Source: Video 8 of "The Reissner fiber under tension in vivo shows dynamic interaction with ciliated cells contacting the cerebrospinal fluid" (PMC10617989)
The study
The authors image the Reissner fiber, an acellular thread lying in the cerebrospinal fluid of the spinal cord's central canal, in living zebrafish larvae. They cut it with a laser to study its mechanical properties and its relation to the ciliated cells around the canal.

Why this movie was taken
It is one of three example recordings (Videos 7-9) of a focal cut with a pulsed UV laser, triggered manually during acquisition. The larva is 3 days old, paralysed, and triple transgenic: sspo-GFP labels the fiber; pkd2l1:GCaMP5G (calcium sensor) and pkd2l1:tagRFP label cerebrospinal fluid-contacting neurons. Single panel, spinning disk, side view, rostral left, dorsal top; signal appears dark on a light background. The printed clock runs from 00:00:00 to 00:00:37, read as seconds; the caption instead gives 40 Hz for 25 s. Scale bar 5 µm. The cut site and time are not marked in the two frames seen. Which of the three examples this is, is not stated.

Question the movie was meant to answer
What happens to the fiber on either side of the cut, and over what time?

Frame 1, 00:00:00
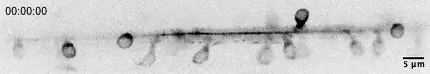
The Reissner fiber is intact and stretched almost straight along the central canal: its sspo-GFP signal forms a thin, continuous line through the middle of the field, with no gap, recoil or slack. It fades toward both ends, probably because the canal tilts out of the focal plane.

The fiber is an aggregate of SCO-spondin, a giant glycoprotein. Other work shows that it is secreted into the cerebrospinal fluid by the subcommissural organ and the floor plate, and that it assembles into a thread that moves slowly toward the tail. Motile cilia project from the canal wall around it but are unlabelled here. The pkd2l1 neurons sit mostly ventral to the fiber, with one prominent cell dorsal to it, and several extend a neck toward the canal, where their apical endings contact the fluid. The dorsal cell's strongly labelled apical pole almost meets the fiber. Such neurons sense spinal bending in a fiber-dependent way. Their unequal signals could reflect calcium, expression or focus, which one frame cannot separate.

Straightness suggests tension but does not prove it. The cut tests this: stored tension should make the free ends retract, while attachments to cilia or cells, or viscous drag, should slow or bend that motion. Paralysis removes muscle-driven movement as a confound.

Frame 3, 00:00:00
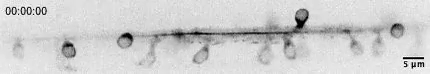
The Reissner fiber has not visibly responded to a cut yet: over these few frames, all within the first clock second, it remains taut through the middle of the canal, with no free end, recoil or slack. Its sspo-GFP signal varies slightly in strength, most noticeably beside and caudal to the dorsal neuron, but this is no larger than frame-to-frame noise or a slight focus shift. Because the fiber is faint there, its continuity is less certain than in the middle.

The pkd2l1 neurons keep their positions and none brightens. The dorsal neuron is already dimming, its cell body losing roughly 15% over these frames, while most other neurons hold steady. It may be recovering from calcium activity that began before the recording, although bleaching is not excluded, so its baseline is a falling one.

A broken row of labelled material just ventral to the fiber also stays in place. It lies along the canal floor, so it is probably SCO-spondin in or on floor plate cells, although neuronal apical endings could contribute. It offers a fixed reference against which any retraction can be measured.

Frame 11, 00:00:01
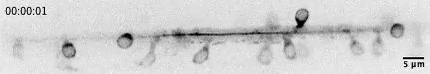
The Reissner fiber is still intact and taut as the clock reaches one second. It keeps the same straight course relative to the pkd2l1 neurons and the labelled material along the canal floor, without a gap, sideways bowing or shift along the canal. Its sspo-GFP signal flickers in small grains beneath the dorsal neuron, but these do not persist or move steadily in one direction, so they show neither tailward transport nor damage. A faint line continues caudally past that neuron at the same level, making the fiber's continuity there more likely and its dimness probably a matter of focus.

Faint, diffuse label persists between the dorsal neuron's apical pole and the fiber. It is probably the cell's apical extension reaching into the canal, which in other work bears microvilli close to the fiber, but a physical attachment cannot be resolved here.

No neuron brightens, but the dorsal neuron keeps dimming, its cell body now nearly a third below its first value, and a ventral neuron near the rostral edge of the view begins to fade more mildly. Most of the others change much less, so whole-field bleaching alone is unlikely. Calcium falling after earlier activity in these two cells is probable.

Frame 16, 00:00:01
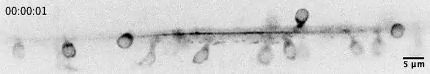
The Reissner fiber remains uncut and under no visible new load. It keeps its straight, continuous course past the pkd2l1 neurons, with no free end, slack or movement along the canal. Beneath the dorsal neuron, it may sit very slightly closer to that cell's apical pole than before. The difference is at most about 0.1 µm, near the limit of what can be measured here. If real, it would fit a small sideways fluctuation driven by beating cilia or fluid flow, but a slight focus change could look the same.

The diffuse label between that apical pole and the fiber changes its grain from frame to frame but stays in place. The fiber therefore gives no sign of being pulled toward the cell or released from it. The neurons hold their positions. The dorsal neuron goes on dimming, in its apical pole as well as its cell body, so it is settling from an earlier, probably calcium-rich state while the fiber beside it stays still. No other neuron shows a sustained rise.

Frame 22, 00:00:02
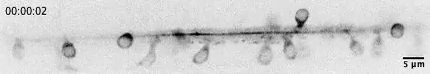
The Reissner fiber is still intact and behaves as a steadily held thread: it stays straight and continuous, with no free end, recoil or bowing. The possible slight approach toward the dorsal neuron's apical pole has not progressed, which favours a small fluctuation or focus change over a sustained pull.

Between that pole and the fiber, the diffuse label now looks like a short bridge slanting rostrally, with a denser spot where it meets the fiber's line. The spot stands out toward the end of the interval, but its contrast is close to the flicker, so I do not read it as a new contact. It is probably the neuron's apical extension overlapping the fiber in projection. The neck of the ventral neuron just rostral to it reaches toward the same stretch, so cells on both sides of the canal come close to the fiber here. If they are attached, a cut nearby should deflect the fiber or tug on them.

The dorsal neuron has now lost about half its starting cell-body signal, a smooth decline that began with the fiber intact. Any later fall in this cell therefore cannot be credited to a cut. No other neuron shows a sustained rise.

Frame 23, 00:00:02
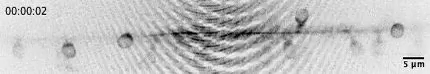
The Reissner fiber is probably being hit by the UV laser now. Curved interference fringes, most likely laser light reaching the camera, sweep across the canal and are strongest over the stretch rostral to the dorsal neuron. They break the fiber's sspo-GFP line into slanted pieces, but similar stripes cross the tissue around it, so these pieces are not evidence of severed ends.

Where the fiber can still be followed, rostral to the fringes and beneath the dorsal neuron, it keeps its earlier course without clear retraction or bowing. Either it is not yet severed or its ends have had too little time to move visibly. A focused pulse would be expected to break the SCO-spondin aggregate locally, after which any stored tension could pull the ends apart.

The ventral pkd2l1 neurons under the fringes are hard to see because they are masked, which says nothing about their calcium or survival. The neurons still visible outside this zone have not moved.

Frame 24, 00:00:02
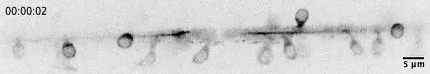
The Reissner fiber is now severed, and its two ends have sprung apart within about a quarter of a clock second. With the laser fringes gone, the sspo-GFP line stops abruptly on both sides of a gap of roughly 13 µm, between the two middle ventral neurons. A focused cut would probably destroy a much shorter piece. The narrow pale strip near the gap's centre, about where the laser struck, spans the canal's diffuse label as well, so the pulse probably bleached or cleared soluble or wall SCO-spondin there. Much of the opening is therefore probably recoil under stored tension, released on both sides, although destruction or bleaching of a longer stretch could contribute.

The rostral end tilts dorsally and looks thick, but it lies across a patch of label that was already on the canal here before the cut, so thickening of the fiber itself is uncertain. The caudal end is thinner and straighter. Both stumps stay near the canal's middle rather than collapsing, consistent with support from cilia or attachments.

The ventral neurons reappear intact in their old positions, so the cut spared them. None shows a clear calcium rise yet.

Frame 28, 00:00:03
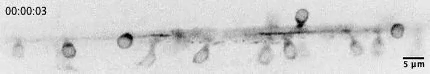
The Reissner fiber keeps recoiling on both sides of the cut, so some tension remained after the initial opening. The rostral tip withdraws about 4 µm in successive steps, while the caudal tip moves about 3 µm, mostly early in the interval, then slows. The gap widens to roughly 21 µm. This slowing after a fast release fits a stretched thread braked by viscous fluid or by attachments along the canal.

The rostral tip loses its dorsal tilt and slides out of the labelled patch it overlapped. The patch stays put as the thin fiber moves on. Label of the same shape flanked the fiber here before the cut, so it is not bunched-up or shed fiber. It is probably SCO-spondin on the canal wall or the apical ending of a cell out of focus, now uncovered. The fiber slips off it without dragging it along, which argues against a firm anchor there.

The floor label and neurons stay fixed, so the fiber moves relative to the canal. No neuron is visibly tugged or shows a clear calcium rise.

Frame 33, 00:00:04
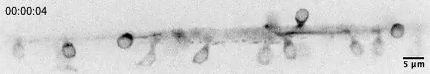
A pkd2l1 neuron probably responds as the Reissner fiber's free end slips past it. The caudal tip draws level with the blurred dorsal cell just above the canal, and within three frames a compact spot at the base of that cell, at the dorsal canal wall, brightens to about two and a half times its earlier signal. The cell body brightens by about half one or two frames later. This apex-then-body rise fits a calcium transient starting in the apical ending. Isolated neurons of this type are mechanosensory (PMC6143598), so contact with the moving fiber or its loss could be the trigger, although coincidental spontaneous activity is possible. Fiber caught at the wall could explain the spot, but not easily the brightening of the cell body.

The fiber is still recoiling. Its caudal end shortens by about 4 µm, buckling slightly, straightening, then curving up toward the spot with faint material slanting between them, so a brief attachment to that ending is plausible. The rostral tip retracts about 2.5 µm, mostly early, leaving a gap of roughly 27 µm.

No neuron visibly moves, and no other cell body shows a clear rise.

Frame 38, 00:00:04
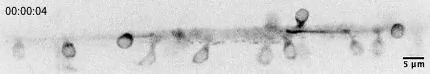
The blurred dorsal neuron's response fades as the Reissner fiber's caudal end pulls away from it. The compact spot at its apical ending loses most of its extra signal over these frames, while the cell body stays bright for about three frames and only then begins to fall. The slower decay in the body supports a brief calcium transient over a piece of fiber left at the wall, although the two could coexist.

The fiber's curved end straightens at the same time, leaving a faint trail that vanishes, and it recoils along its axis again. Once straight, the caudal tip withdraws about another 1 µm in small steps and becomes blunter and denser, perhaps because SCO-spondin strands are shortening or folding back, although better focus could contribute. The rostral tip creeps back a further 1-1.5 µm as it fades, so the gap, now roughly 30 µm, still opens from both sides.

The tip slides between the focused dorsal neuron's apical pole and the ventral neuron's neck without visibly tugging either. Neither of those cells brightens.

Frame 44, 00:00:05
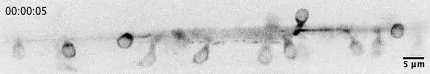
The Reissner fiber's caudal end is folding as it withdraws, so the recoil is no longer a simple axial slide. The tip retreats about 1.5 µm toward the tail in uneven steps. A ventral kink forms just behind it, the end hooks into a compact knob, and this then opens into a short, ventrally pointing tail beside the dorsal neuron's apical pole. This supports folding over simple focus change as a reason for the blunt, dense tip I noted earlier. Resistance at the end while the fiber behind still pulls back could buckle it; drag, beating cilia or unevenly damaged SCO-spondin are all possible causes.

A tiny labelled speck stays near the place the tip has left and fades, probably a shed fragment or material held on the cilia. The rostral end withdraws too, but by less than 1 µm, while the wall patch it left stays fixed.

The dorsal neuron's pole is not dragged along, even with the tip this close, and its cell body does not brighten. The blurred dorsal cell rostral to it returns most of the way to its resting signal, as expected at the end of a brief calcium transient.

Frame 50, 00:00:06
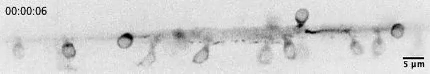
The Reissner fiber's caudal end retracts in a stick-and-slip fashion, pausing and then pulling away past the dorsal neuron. The ventral hook barely moves at first, then straightens into line with the canal, and only then does the tip accelerate. It withdraws nearly 3 µm in all, with the largest step at the end. Residual tension therefore still pulls the stump tailward, while something near this spot probably held it back, such as cilia or the neuron's apical ending. The hook's extra drag could also have slowed it until it unfolded.

As the tip leaves, the fiber just behind it sags ventrally and the tip points slightly dorsally, so the stump remains slack and buckled near its end. The dorsal neuron's apical pole stays in place, with faint label lingering beneath it; any attachment gave way without visibly displacing the cell.

The rostral stump goes on creeping headward by about half a micrometre, smoothly and without such jumps, so the halting is peculiar to the caudal side here. No cell body shows a calcium rise, even after the fiber's departure.

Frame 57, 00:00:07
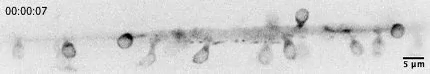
The Reissner fiber's caudal stump is still shortening toward the tail, so the cut's tension was not spent when its hook came free. Its tip withdraws about 4.5 µm, nearly stalls for a moment midway as the sag straightens out, then slips on and slows again. This repeats the earlier stick-and-slip, now well past the dorsal neuron, so that cell cannot be the only brake. Cilia or other attachments along the canal are likely candidates.

The tip first swings ventrally, then loses its dense, sharp end and becomes broad and diffuse, its free end finally slanting toward the dorsal wall. SCO-spondin strands may be fraying or snagging on dorsal cilia, although tilting out of focus would look similar. The strongly labelled stretch shortens without clearly thickening, and its grain moves caudally nearly as far as the tip does, so the fiber is sliding tailward rather than piling up at its end.

The rostral stump withdraws about another 1 µm, far more slowly than the caudal one. The dorsal neuron's pole stays put, and no cell body shows a sustained calcium rise.

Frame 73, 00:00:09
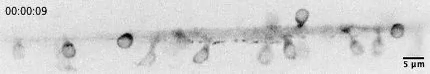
The Reissner fiber is still recoiling from both sides. The caudal tip withdraws about 4 µm: its dorsally slanted end fades or folds in as the stump straightens, the tip nearly stalls, then slips on again. The rostral stump speeds up. Its last visible segment beside the strongly capped rostral neuron shortens by nearly 3 µm, the final part vanishing in a step at about 8 s as the tip slides alongside that cell. The gap is now about 50 µm.

The caudal edge of the dense stretch does not move while its tip approaches, shrinking it to a compact clump about 2 µm long. The clump sits over a ventral neuron's apical extension, with a fainter line continuing caudally. SCO-spondin may be bunching or snagging there, but fiber leaving focus beyond a fixed point, or overlap with that cell's ending, fits too.

The rostral neuron's apical cap is at most a few per cent stronger while the stump lies across it, and begins to weaken as the tip passes. Overlapping fiber therefore explains the change better than calcium. No other neuron shows a clear rise or displacement.

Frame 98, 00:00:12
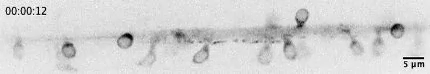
The Reissner fiber's caudal stump lingers, then slips free and retracts another 8 µm or so toward the tail. Its tip barely moves at first, leaves the ventral neuron's apical ending, then withdraws steadily to the next ventral neuron's ending. The gap now nears 60 µm. This repeated hold and release suggests residual tension working against local resistance, from cilia or apical endings, although no link is resolved. As it frees itself, the tip droops ventrally and then realigns, so its end is still flexible.

A smaller part of the clump stays on that neuron's neck after the fiber leaves. My earlier clump was therefore mainly fiber overlapping this apical ending, and the line caudal to it was fiber still in focus; a little SCO-spondin may also remain stuck there. The neuron is not dragged along.

Rostrally, a faint line still reaches the capped neuron from its rostral side, so the stump's tip is probably hidden alongside that cell. The cell's apical cap has fallen by several per cent, to slightly below its level before the cut, as the denser fiber left it. This is the opposite of a calcium response. No cell body shows a clear calcium rise.

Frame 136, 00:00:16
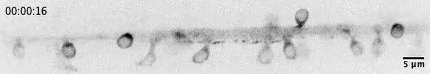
The Reissner fiber is slipping alongside a neuron on each side of the gap. Caudally, its last short segment, between the ventral neuron's apical ending and the caudal-most round cell, shortens by 2-3 µm in roughly the first second, then disappears against the cell. The round neuron's apical signal peaks as the tip arrives, then weakens, which fits dense fiber lying across the cell and sliding on, though calcium or focus could contribute. I cannot follow a free end beyond it yet. Residual tension was therefore still pulling tailward about ten seconds after the cut, slowly enough to suggest sustained drag or weak attachments. The neuron does not move.

Rostrally, the hidden tip comes out on the far side of the capped neuron at about 14-15 s. The faint line that had reached the cell detaches from it and draws back 2-3 µm, leaving a clear space between them, while its end sharpens. The rostral stump thus keeps retracting more than ten seconds after the cut, and passes this cell without displacing it.

The wall patch and floor label remain fixed, and no cell body shows a clear, sustained calcium rise.

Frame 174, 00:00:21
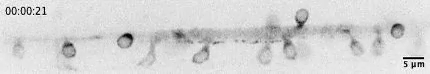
The Reissner fiber's caudal stump slides out from behind the round neuron and leaves the view, while its rostral side has nearly finished recoiling. At about 17-18 s a short, dense end emerges on the round cell's caudal side. It then runs tailward faster than before, covering about 6 µm in roughly one and a half seconds until it passes the edge of the field at about 19 s. The stump therefore lingered beside that cell for several seconds and then slipped free, another hold and release. As it leaves, the cell's apical signal falls back to its level before the tip arrived, so that rise was mainly overlapping fiber.

The rostral stump, now sharper, ends about 4 µm short of the capped neuron. Its tip withdraws roughly 1 µm, mostly in the first two seconds, then nearly holds. It stays fairly straight along the canal, so remaining tension is probably small or balanced by drag, cilia or attachments. The gap is at least about 78 µm once the caudal end has gone.

The wall patch, floor label and neurons stay put, and no cell body shows a sustained calcium rise.

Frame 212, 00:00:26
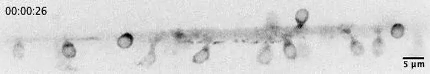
The Reissner fiber's rostral stump has almost stopped retracting. Over about five seconds its tip creeps back by perhaps half a micrometre, close to measurement error, and ends about 4 µm short of the capped neuron. Any remaining tension is therefore balanced by drag, cilia or attachments, or is too small to move the stump visibly.

The end of the stump is not rigidly fixed. Its slight dorsal tilt flattens at about 24 s, returns by 25 s with a lift of about half a micrometre, and is subsiding again by 26 s. Beating cilia or fluid flow could rock a slack free end this way, but small focus changes would look similar.

No caudal stump comes back into view, so its final position remains unknown. The wall patch and floor label stay in place more than 20 seconds after the cut, as expected of material belonging to the canal lining. No neuron moves or shows a sustained calcium rise, and the capped neuron's apical signal is steady.

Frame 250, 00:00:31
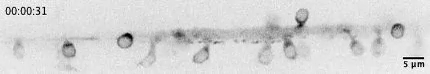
The Reissner fiber's rostral stump has stopped retracting, but its end still moves from side to side. The last few micrometres lie flat at first, tilt dorsally at about 28 s, then bend into a small kink that lifts the tip by about half a micrometre or slightly more. The kink smooths into a gentle slope within about a second, and by 30 s the stump lies flat again. Throughout, the tip remains about 4-5 µm short of the capped neuron, with no net axial shift beyond measurement error.

A local bend that reverses while nearby neurons stay equally sharp makes focus change a weaker explanation for the rocking I noted earlier. The free end is probably slack and flexible, nudged by motile cilia or the flow they drive, although neither is labelled. The stump farther rostrally shifts much less, perhaps because tension or attachments still hold it.

The wall patch and floor label stay fixed. No caudal stump reappears, and no neuron moves or shows a sustained calcium rise.

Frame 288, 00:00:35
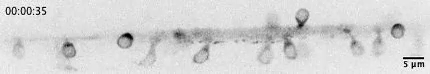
The Reissner fiber's rostral stump stays where its recoil left it, while its free end goes on flexing in place. The tip remains about 4 µm short of the capped neuron. It kinks toward the dorsal wall by about half a micrometre at 31-33 s, flattens briefly near 34 s, lifts again, and partly subsides within a second. These repeats, similar in size to the earlier bends, fit a slack end nudged by cilia or the flow they drive. By 35 s the end is fainter and less sharply defined, so it has probably moved partly out of focus, and I do not read this as new shortening or regrowth.

More than 30 seconds after the cut, the ends have not rejoined and no caudal stump reappears. The wall patch and floor label hold their places.

The caudal-most round neuron's apical signal varies in grain and strength without a lasting trend, which is not evidence of a calcium response. No neuron is displaced or shows a sustained rise in its cell body.

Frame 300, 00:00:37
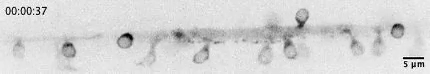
The Reissner fiber's rostral stump ends the recording parked and flexible. Its tip stays about 4 µm short of the capped neuron, while its last few micrometres tilt dorsally, flatten around 36 s and lift again by 37 s. The tip also sharpens again at 36 s, supporting loss of focus, not shortening, as the reason it faded earlier. This reversible motion still fits a slack end rocked by cilia or fluid flow.

Overall, the cut released tension on both sides: fast opening within the first second, then slower withdrawal, smoother rostrally and longer and more halting caudally. The final gap is at least about 78 µm, with no rejoining. Local holds and later slips suggest weak attachments or drag along the canal, though no link was resolved. The printed clock advances one second every eight frames. If these frames are consecutive at the caption's 40 Hz, true times are about five times shorter; if they span its full 25 s, about a third shorter.

The wall patch and floor label remain, and no neuron is displaced or shows a sustained cell-body calcium rise. The one clear rise, in the blurred dorsal cell as the fiber tip passed, was brief.

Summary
The Reissner fiber, an SCO-spondin aggregate, lies along the fluid-filled central canal close to the apical endings of pkd2l1 neurons. Until about 2 s it was straight, continuous and almost still. The laser then severed it between two ventral neurons, and within about a quarter of a clock second the ends were about 13 µm apart. The gap reached about 21 µm by 3 s, 30 µm before 5 s, 50 µm by 9 s and 60 µm by 12 s. The caudal stump bent, hooked, paused and slipped past several neurons, emerged beyond the caudal-most round cell and left the view at about 19 s. The rostral stump withdrew more smoothly, passed the capped neuron at about 8-15 s and stopped about 4 µm rostral to it by about 21-25 s. Its free end flexed reversibly until 37 s, probably moved by cilia or flow. The ends did not rejoin and no neuron was visibly displaced. A blurred dorsal neuron brightened briefly as the caudal tip passed its apical ending; no cell body showed a lasting rise. The focused dorsal neuron dimmed by about half before the cut, so its decline is not an effect of cutting.

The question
Both cut ends retract, so the fiber was under tension. Opening is fastest just after the cut (clock 2 s), then slows over 10-20 s. Comparing 0, 2, 5, 12 and 19 s shows this; the final gap is at least about 78 µm. From the estimated cut site, marked by a pale strip in the canal's diffuse label, the rostral tip withdrew roughly 28 µm and the caudal one at least 50 µm, with bends and pauses that suggest local resistance. The answer is clear for retraction, but partial for its endpoint and mechanism: fringes hide the severing, the caudal tip leaves the field, and cilia are unlabelled. Absolute speeds are uncertain: if the frames are consecutive at 40 Hz, clock times shrink fivefold; if they span 25 s, by a third.

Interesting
1. The caudal tip hooks at the dorsal neuron's pole, holds at two more neurons, and each time slips free. This could reflect weak links to cilia or apical endings. The behaviour is clear, but its cause is uncertain. In companion Video 7 the fiber clears the field within about 1.5 clock seconds, so such slow, halting withdrawal is not universal. Cutting with cilia labelled, in cilia mutants, or after ablating such a neuron would test it.

2. The blurred dorsal neuron's apical ending brightens about two and a half times as the fiber's free end passes, its cell body follows by about half, and both fade within a few clock seconds. This may be a mechanosensory calcium transient; isolated neurons of this type respond to pressure through Pkd2l1 (PMC6143598). I am fairly confident of the transient, less of its trigger, because it happened once and spontaneous activity or brief fiber capture could contribute. In Video 9, by contrast, two cells beside the cut itself brighten strongly and for much longer. Two-channel imaging of many cuts, with sham pulses and pkd2l1 mutants, would test it.

3. A labelled patch that the rostral stump slid out of was there before the cut and never moved, so it is probably canal-wall SCO-spondin or a cell ending, not shed fiber. The diffuse label bleached or cleared at the cut site partly returns over the following tens of clock seconds, perhaps because soluble SCO-spondin moves in, although changes in focus could contribute. Separately coloured fiber and neuron labels, and bleaching the canal without cutting, would decide.

